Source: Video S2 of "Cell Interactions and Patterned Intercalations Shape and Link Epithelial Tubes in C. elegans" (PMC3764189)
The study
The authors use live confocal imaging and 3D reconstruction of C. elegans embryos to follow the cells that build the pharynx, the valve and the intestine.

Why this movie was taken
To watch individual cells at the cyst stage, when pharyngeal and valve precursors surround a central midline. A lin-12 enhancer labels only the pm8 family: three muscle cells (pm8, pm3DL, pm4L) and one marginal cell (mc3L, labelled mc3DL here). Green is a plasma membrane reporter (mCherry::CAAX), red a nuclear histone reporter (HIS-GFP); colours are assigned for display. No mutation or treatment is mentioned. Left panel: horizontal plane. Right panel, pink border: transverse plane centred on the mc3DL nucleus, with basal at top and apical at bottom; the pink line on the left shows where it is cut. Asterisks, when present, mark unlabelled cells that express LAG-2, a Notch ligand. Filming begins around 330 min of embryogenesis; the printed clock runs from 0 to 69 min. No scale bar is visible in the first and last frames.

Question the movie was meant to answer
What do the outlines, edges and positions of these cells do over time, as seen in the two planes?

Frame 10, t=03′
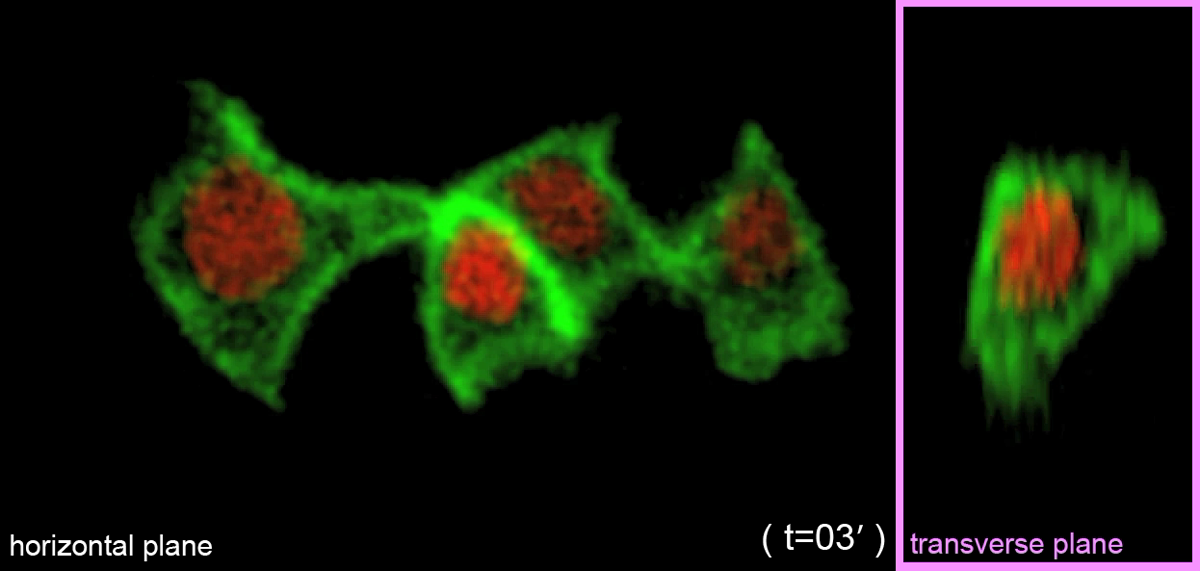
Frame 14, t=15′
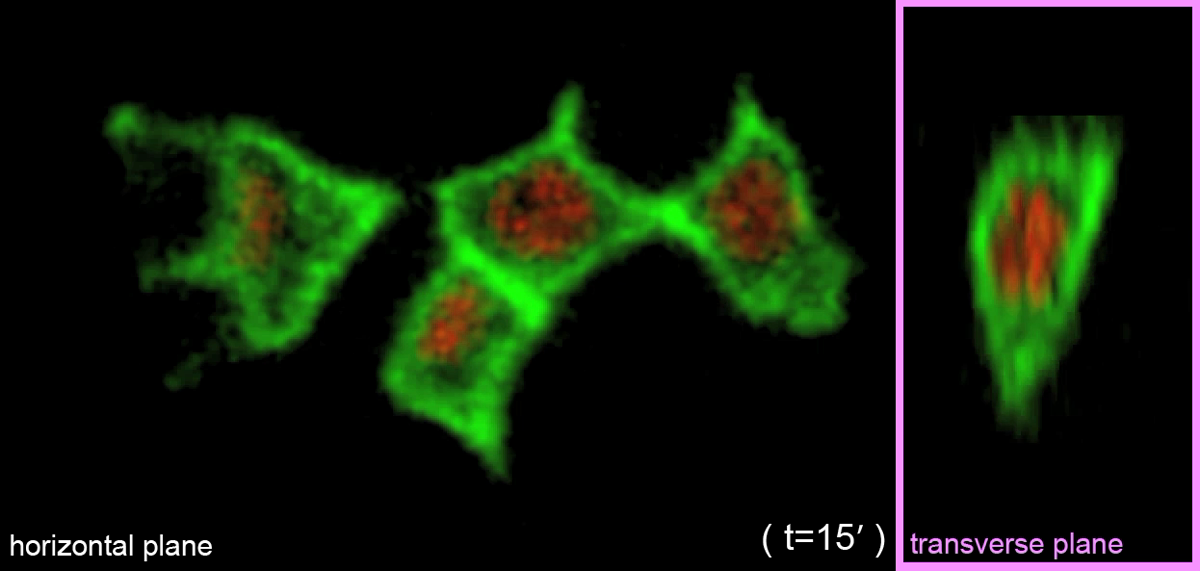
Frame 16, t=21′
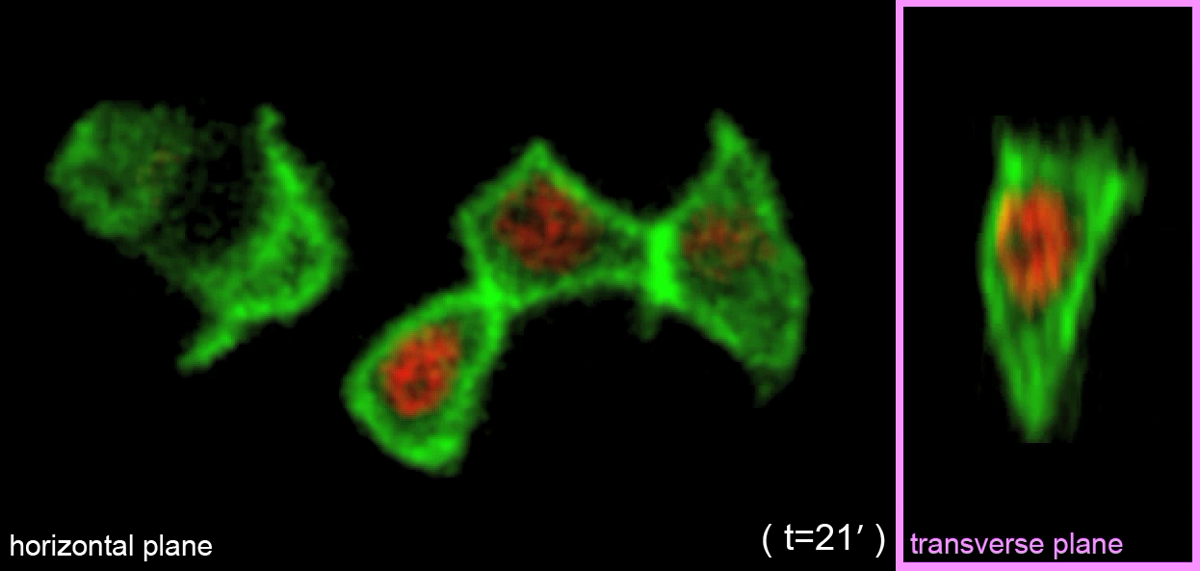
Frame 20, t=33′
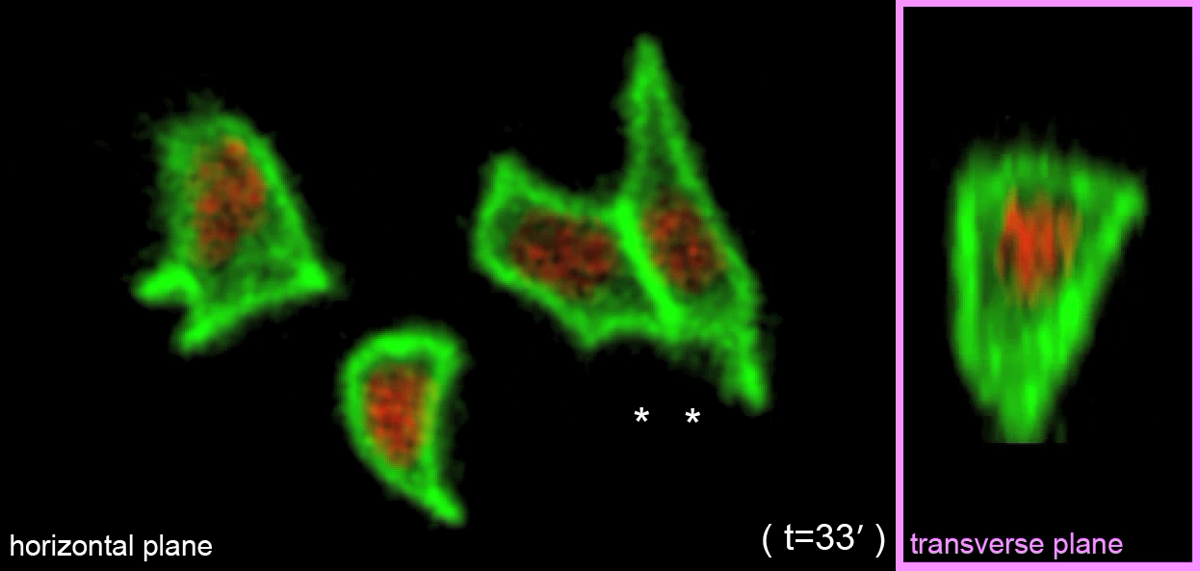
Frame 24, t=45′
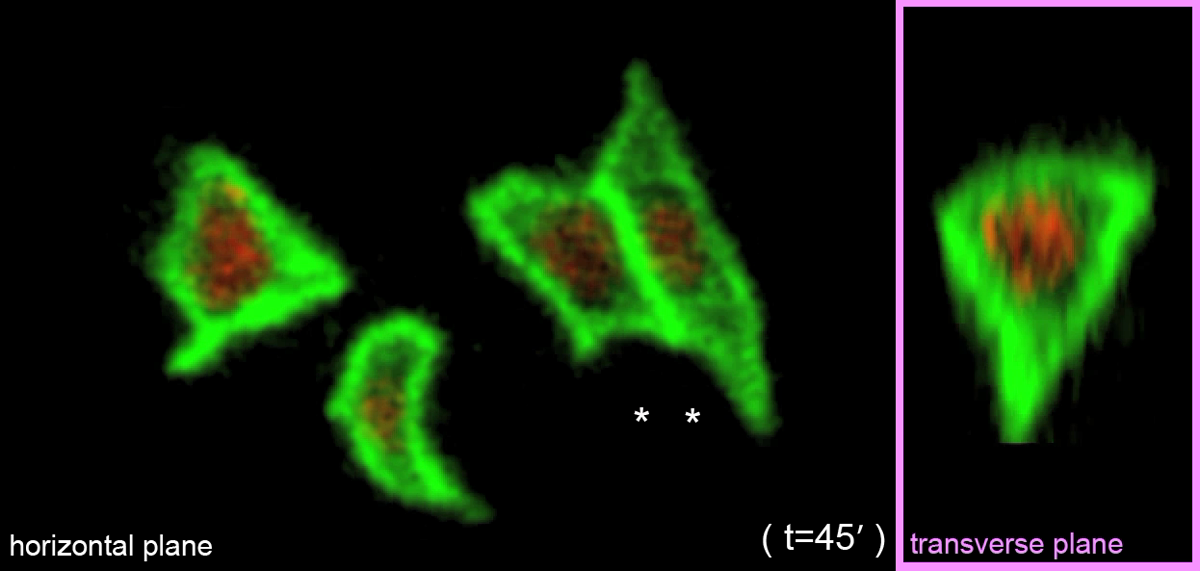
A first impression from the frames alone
The family loses two contacts in sequence while a third grows from a point into a long seam. Frames: the bridge to the first end cell is a point at 12′ and open at 15′. The border between mc3DL and its inner neighbour is broad at 18′, a neck at 21′, a thread at 24′ and gone at 27′. Over the same minutes the contact with the partner lengthens into a straight seam that lasts to 69′. Known: one junction shrinking as another grows is how epithelial cells intercalate. Inference: unlabelled neighbours wedge into the two gaps, and a rule of adhesion or tension spares one pair. The background does not explain which contacts survive. A changing plane could mimic part of this, but the cells stay apart for over 40 minutes.

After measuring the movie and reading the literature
A muscle cell leaves its dorsal neighbours
In the forming worm throat, one muscle cell (pm4L) parts from the support cell beside it and slips through a row of such cells, while that support cell and its sister (pm8) widen their shared border, a rearrangement the authors already drew and described.

The worm pharynx forms from wedge-shaped cells around a midline. This movie follows four related cells: the sister muscles pm3DL and pm4L, and the sisters mc3L (a marginal cell) and pm8.

First, what is missing: the cause was not tested, and no 3D stack covers the losses. Everything measured comes from one embryo in one plane.

Within that limit, the pixels agree with the first reader. The border between mc3L and pm4L shrinks from about 175 pixels to 106 at 18 minutes and 55 at 24. The two cells are then separate in 15 of 15 later time points at four of four thresholds. pm3DL separates earlier, and is apart from mc3L in 19 of 19 time points from 15 minutes. Meanwhile the mc3L-pm8 border grows from about 50 to 188 pixels, then eases to 146.

Some measurements go against a simple account. pm3DL nearly touches pm4L again late, merging with it at low thresholds. Its nucleus leaves focus soon after the loss, and its distance from mc3L does not rise at that moment. That loss may be partly an effect of the plane. A first segmentation by watershed disagreed about early borders and was rejected because it leaked. Video S3, a 3D rendering of a later stage, shows a pm4L-mc3L gap from the side and at the end, but tilted views merge them, so a thin contact at the midline is not excluded.

The event is in the source paper. Figure 6B, with all pharyngeal membranes labelled, shows pm4L starting dorsal to a row of marginal cells and passing through it, with mc2DL coming to lie between pm3DL, pm4L and mc3L. The text says pm4L's lamellipodium breaches the row and the cell follows, as a rotation around the midline. Figure 7E marks pm4L rotating away. The tall mc3L-pm8 border is drawn in Figure 6B too.

So the reader's guess that unlabelled neighbours wedge in is right in essence, though the figure shows one cell, not one per gap. The proposed rule of adhesion or tension is unsupported: the E-cadherin figures do not compare these borders. Kinship is a weak lead, since pm3DL and pm4L are also sisters and are parted by the marginal row.

The nearest other work opened concerns protrusion-led intercalation in the worm epidermis and a contact atlas up to the 350-cell stage. What is new is only a timed border curve from one embryo, hence the low score.

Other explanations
Plane or focus change: about 5% as the whole cause for mc3DL-pm4L, because the border shrinks gradually over 5 time points and nuclear distance doubles. About 60% that pm3DL and pm4L still touch in another plane. Video S3 is mixed on this: joined in frames 2-4 at all 3 thresholds, split by 3-9 px at threshold 50 in several tilted views.

A different neighbour in each gap: about 10%. Fig 6B shows one cell, mc2DL, bordering all three.

A rule of adhesion or tension sparing one pair: 15%, untested. Figs 8 and S2 show HMR-1 around pm8, the valve and the midline, not a comparison of these borders.

Kinship rule (sisters stay together): 5%. Only two sister pairs, and the text says pm4L and its sister become separated by a row of marginal cells.

Thresholding cuts a thin bridge: under 5% for the pm4L loss, which holds at 4 of 4 thresholds.

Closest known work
PMC3764189 (source, opened): nearest; same cells, movie and event. Left as new: only a timed border-length curve.
PMC5127194 (passages opened): epidermal dorsal intercalation led by protrusive cell tips rather than mainly by junction rearrangement. Same kind of protrusion-led intercalation; different tissue and cells.
PMC7721714 (passages opened): cell-cell contact atlas from the 4- to 350-cell stages, 17 embryos with membranes. Same kind of measurement; whether it reaches these cells at about 345-375 min was not checked.
PMC7544503 (abstract only): HMR-1 attachment during neurulation; different borders.
Searches gave no other paper on pm4L crossing the row, judging by titles and openings.

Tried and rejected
Watershed borders: seeds leaked; only gap distances kept. First chord method: failed at 0 and 3' for pm8 and for pm3DL-pm4L; rerun with a bent-path chord and connectivity at 4 thresholds. Brightest-chord seam: catches other edges. Component counts in Video S3: depend on view and threshold, reported as mixed. Videos S1 and S4 do not show the event.

